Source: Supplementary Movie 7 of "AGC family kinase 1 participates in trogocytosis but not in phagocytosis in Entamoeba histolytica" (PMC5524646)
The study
The authors isolate amoeba proteins that bind the membrane lipid PtdIns(3,4,5)P3, pick two related kinases, EhAGCK1 and EhAGCK2, and use gene silencing, uptake assays and live imaging to ask what each does when the amoeba takes up fluid, red blood cells, dead cells or pieces of live cells.

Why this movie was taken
It is the dead-cell test for EhAGCK2. Living trophozoites (the amoeboid form) constitutively express full-length EhAGCK2 with GFP at its N terminus (green). They are given CHO (hamster) cells that were killed beforehand and labelled with a dye (red; probably CellTracker orange, which the methods list along with a blue version). Single confocal view, 63x oil objective, 35 °C. The printed clock runs from 0 to 1.078 s over 8 frames, about 0.15 s apart if evenly spaced. Scale bar probably 10 µm, as in the matching figure.

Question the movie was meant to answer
Where is GFP-EhAGCK2 in the amoeba when it encounters dead cells, and does its distribution change over time?

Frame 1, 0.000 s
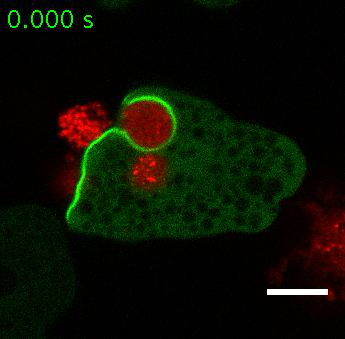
Entamoeba histolytica trophozoites feed by phagocytosis. Surface receptors bind a dead cell, local signalling that includes PtdIns(3,4,5)P3 recruits effectors to the membrane, and actin drives a cup around the prey until it seals into a phagosome. EhAGCK2 came out of a PtdIns(3,4,5)P3-binding screen, and lipid probes in other work place PtdIns(3,4,5)P3 on this amoeba's cups and extended pseudopodia (PMC6563779). The experiment therefore asks whether this kinase gathers where the amoeba meets dead CHO cells, and whether it stays there.

The amoeba is already mid-ingestion. GFP-EhAGCK2 lines a deep cup around a dyed, round target about 9 µm across (if the bar is 10 µm), at roughly three to five times the cytosolic level, and the cup still appears open on its outer side, next to a second, granular dead cell. The kinase layer continues from the cup lip along the neighbouring plasma membrane, which touches that second cell and then faces blurred, dyed material, so some of this stretch may be contact lying out of focus. The rest of the surface shows no such enrichment, while a cytosolic pool fills the body and is excluded from many vacuoles. Deeper inside, a smaller dyed body lacks a distinct kinase rim; it is probably an earlier meal whose phagosome has lost, or never had, EhAGCK2.

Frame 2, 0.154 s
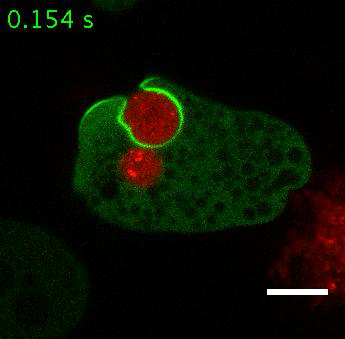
The amoeba is advancing its cup around the dead cell while EhAGCK2 leaves most of the membrane that had faced the second cell. A smooth, vacuole-poor lobe, probably actin-rich ectoplasm, has swelled up along the prey's previously exposed side, narrowing the mouth in this plane from about 4 to 3 µm. The kinase lines this lobe's prey-facing membrane and both faces of the opposite lip, but the cup remains open. The lobe's interior also carries about twice the body's cytosolic signal. That may only reflect its lack of vacuoles, because similar lobes are bright with the sister kinase EhAGCK1 in a companion movie.

The lobe now occupies much of the space where the granular second cell sat, so that cell has been pushed aside or lies above or below the plane. The long kinase layer that bordered it is reduced to a weaker arc over the lobe's crest, next to a faint haze of dye that suggests contact may continue out of focus there. This fits contact-dependent, reversible recruitment, perhaps as local PtdIns(3,4,5)P3 falls, though a focus shift could contribute. The deeper body still lacks a rim.

Movement of several micrometres in 0.154 s is implausibly fast for cup growth, so the printed time unit may be wrong.

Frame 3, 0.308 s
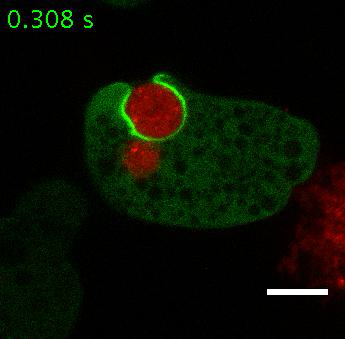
The amoeba is confining EhAGCK2 to the membrane that holds prey: the arc left over the lobe's outer crest has now almost vanished, while the kinase stays strong on the lobe's prey-facing side. Loss from one face and retention on the other, in the same lobe, strengthens the case for contact-dependent recruitment, probably by local PtdIns(3,4,5)P3, though no lipid is imaged here. The cup is already uneven, with the flank beneath the lobe at about six times the cytosolic level and the base at about three.

The cup has not progressed toward sealing. The lobe has climbed a little under 1 µm relative to the prey, but the opposite lip has slipped back about 1.5 µm, so the mouth has widened to nearly 4 µm in this plane. Vacuoles now reach the lobe's base, suggesting endoplasm is flowing in behind its smooth tip. The deeper body still lacks a rim.

A neighbouring amoeba, with about half the signal, has pushed out a lobe several micrometres long without visible kinase enrichment. This is weak evidence that protrusion alone does not recruit EhAGCK2: in a companion movie with live prey, a similarly dim amoeba embraces a target and shows no rim either. The speed would fit a clock in minutes (about 9 s per frame) better than seconds; red-cell uptake by this amoeba was reported to take about 3 min (PMC3531509).

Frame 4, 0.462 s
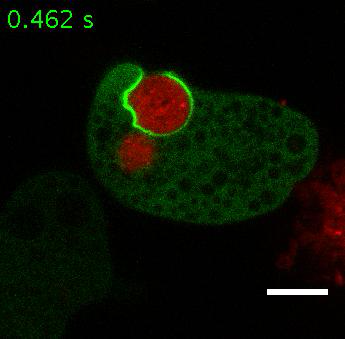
The amoeba has pushed its lobe farther along the dead cell, about 2 µm relative to the prey. On that side the prey's rounded edge has become scalloped, with two bulges of the cup fitted into it. The lobe is probably pressing inward by actin polymerizing or contracting beneath the membrane, but actin is unlabelled, and an irregular dead cell seen at a new level could look similar.

EhAGCK2 follows the advancing contact: it now extends up the prey-facing membrane almost to the lobe's tip, while the outer face stays unenriched. The layer is strongest on the flank beneath the lobe, about six times the cytosolic level, and weakest at the cup's base, about three times. That flank was already equally strong before the scalloping appeared, and the opposite lip keeps about fivefold enrichment while it retreats. The pattern therefore follows the sides of the cup rather than the deformation itself; folded membrane could also thicken the signal.

The opposite lip has lost its kinase-lined outward curl and lies flatter against the prey, about 1 µm farther back. With one side advancing and the other yielding, the mouth stays about 3.5 µm wide and open in this plane. The deeper body still has no rim.

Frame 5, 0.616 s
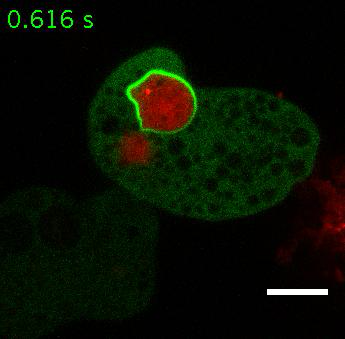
The amoeba has closed its cup around the dead cell in this plane. The lobe swept about 7 µm over the prey's exposed face, its largest advance so far, and met the opposite lip. A notch still separates lobe and body outside, so the membranes may be touching rather than fused, and an opening could remain above or below.

EhAGCK2 now forms a continuous rim around the prey, strongest beneath the lobe at about seven times the cytosolic level and weakest at the cup's base at under three. The kinase reached the newest contact within one frame, while the lobe's outer membrane stayed unenriched. This fits rapid local recruitment, with less kinase on membrane that has held the prey longest. The base was already the weakest part of the open cup, though, so it may also simply have recruited less. The prey now has a pointed corner and a concave flank beneath the lobe; pressure or doubled membrane could contribute to the strong signal there, but the smooth, newly covered face is just as bright.

The neighbouring amoeba's lobe has reached the feeding amoeba, whose membrane shows no enrichment at that contact, so touching another amoeba does not visibly recruit the kinase.

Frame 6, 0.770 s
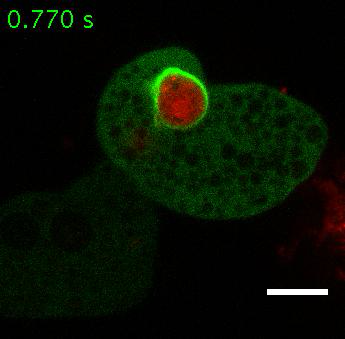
The amoeba keeps the dead cell enclosed, and EhAGCK2 has not left the membrane around it. The prey now has a smaller, rounder section, about 9 µm across and a fifth smaller in area, without its pointed corner or concave flank. The prey may be relaxing or compressing as the cup's grip evens out, but a changed plane is more likely: the deeper dyed body has nearly vanished, dyed debris outside keeps fading, and the rim is blurrier, as expected where membrane is cut at a slant.

EhAGCK2 is more uneven around the prey. It stays about sevenfold above the cytosol beneath the lobe and strong on the opposite side, while the lower flank has fallen from nearly six to about four times the cytosol; the base remains weak, as before. The flank's drop could be local release as the phagosome matures, but the total signal around the prey has not fallen. The broad band beneath the lobe could be sloping membrane, so I would not read it as new recruitment.

The notch persists, so sealing remains unproven. The neighbour's lobe now presses along more of the feeding amoeba, and still no kinase gathers at that contact.

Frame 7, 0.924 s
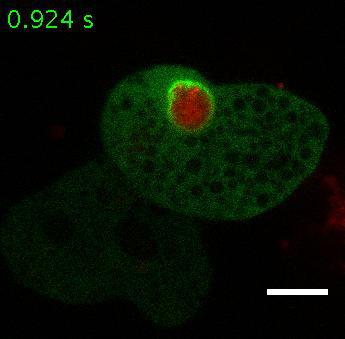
EhAGCK2 is now declining around the enclosed dead cell. The total membrane-associated signal has fallen by about a quarter, while the amoeba's cytosolic signal is unchanged, so bleaching is an unlikely cause. The largest drop is on the side lined by the original opposite lip, from about six to four times the cytosol. The base continues a slow slide but is still about twice the cytosol, and the arc beneath the lobe remains strongest at about six times. Membrane that has held the prey longer is thus losing kinase ahead of the last-covered side, as expected if PtdIns(3,4,5)P3 falls as the phagosome matures.

A shifting plane clearly contributes. The prey's section has shrunk to about 7 by 8 µm with a blurred border, out-of-focus kinase signal now overlies its centre, and dyed material outside the amoeba is fading too, so the cut is probably moving toward one end of the prey.

The remaining arc dips into a notch in the prey's edge, so the amoeba may still be pressing there, or the dead cell may simply be irregular. The lobe has flattened by about 3 µm and its outer cleft is shallower, suggesting the cup is merging into the body, although fusion remains unproven. The neighbour's large vacuoles have shifted 6–11 µm as it streams into a new lobe.

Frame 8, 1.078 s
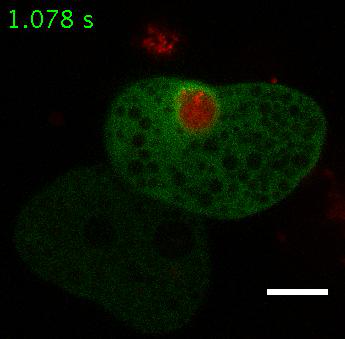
The amoeba has now lost more than half of the EhAGCK2 that surrounded the prey at enclosure. The bright arc beneath the lobe has broken down into a diffuse patch between prey and surface, falling from about six to three and a half times the cytosol, while the base is below twice and barely above the cytosol beside it. The last-covered side thus held its kinase longest. In other work GFP-EhPTEN1, a fusion of a phosphatase that can remove this lipid, briefly gathers on the closing side of dead-cell phagosomes and then disappears (PMC9122207). Loss of PtdIns(3,4,5)P3 after closure is therefore plausible, although no lipid is imaged here.

The focal plane has also moved: the prey's section is down to about 7 µm, dyed debris has almost faded and a new dead cell has come into view. A slanted cut alone should broaden the rim rather than reduce its total signal, so some release is probably real, but its extent is uncertain. The prey keeps its notched edge and internal bright mark.

The phagosome still lies just under the surface, so release does not wait for inward transport. The lobe has sunk about 2 µm and vacuoles have entered it, probably as its actin-rich cortex disassembles. The smoother surface favours sealing without proving it. The new dead cell lies about 3 µm away, and the membrane facing it shows no enrichment, so proximity without contact appears insufficient. Overall, EhAGCK2 marks the cup transiently.

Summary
*Entamoeba* trophozoites ingest dead cells by driving an actin-based cup around them. EhAGCK2 binds PtdIns(3,4,5)P3, so local lipid probably recruits it, though neither lipid nor actin is imaged here. At 0.000 s the kinase lined a deep, open cup and a long stretch of plasma membrane touching a second dead cell. By 0.154–0.308 s that cell had left the plane and the kinase faded from the membrane it had bordered, while staying on prey-facing membrane. A smooth lobe then advanced along the prey, whose edge became scalloped at 0.462 s, and enclosed it in this plane at 0.616 s, with kinase forming a continuous rim about three to seven times above the cytosol. The rim became more uneven at 0.770 s, had lost about a quarter of its total signal at 0.924 s and more than half by 1.078 s, as the lobe flattened into the body. Sealing was never proven. Movements of up to 7 µm per frame are implausible in 0.154 s; the clock may be in minutes.

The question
GFP-EhAGCK2 is cytosolic, excluded from vacuoles, and concentrates on membrane engaging dead cells: the contact and open cup (0.000–0.462 s), then the whole rim at enclosure (0.616 s). Its distribution clearly changes, becoming more uneven at 0.770 s and weaker by 0.924–1.078 s. The movie answers location and early change clearly. It answers late release only partly: the focal plane moves, because the prey's section halves while the deeper meal and outside debris fade. Some release is probably real, since cytosolic signal holds steady and a slanted cut alone should not reduce the rim's total signal. The companion red-cell movie supports this: there EhAGCK2 leaves a phagosome whose dyed outline stays sharp. In the EhAGCK1 companion movie, dead-cell phagosomes have no comparable rim, so the recruitment is not just squeezed cytosol. This is one event in one plane, starts after the cup has formed, and has an uncertain time scale. It cannot show that EhAGCK2 is required for uptake.

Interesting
1. The amoeba lost EhAGCK2 from a long contact as the second cell disappeared, yet kept it in the cup (0.000–0.308 s). It may abandon one prey while finishing another, perhaps because contacts compete for signalling components. Loss in this plane is fairly certain, but faint dye beside the last kinase arc suggests the second cell was still near, out of focus; competition is a guess. Test: present two prey, pull one away with a micropipette, and image kinase and a PtdIns(3,4,5)P3 sensor in 3D.

2. The phagosome's last-covered side held kinase longest, while the flank (0.770 s) and the original far lip (0.924 s) dropped earlier and the base, weak from the start, slid slowly. The phagosome was still just beneath the surface. Release may follow membrane age or closure rather than inward transport. The phosphatase EhPTEN1 gathers briefly on the closing side of such phagosomes in other work (PMC9122207), so it could clear the lipid there. Low to moderate confidence, given the moving plane. Test: fast volumetric imaging of kinase, EhPTEN1 and the lipid sensor, with an extracellular dye that reports sealing.

3. The cup advanced mainly from one side, where the prey became scalloped and pointed (0.462–0.616 s). Kinase did not simply track this deformation: that flank was already six to seven times above the cytosol before scalloping, and the retreating lip stayed at five times. EhAGCK2 may instead mark the cup's sides over its base. Low confidence about force: folded membrane or irregular prey could explain the shape. Test: feed deformable beads, image actin and a membrane marker, and compare EhAGCK2-silenced cells.

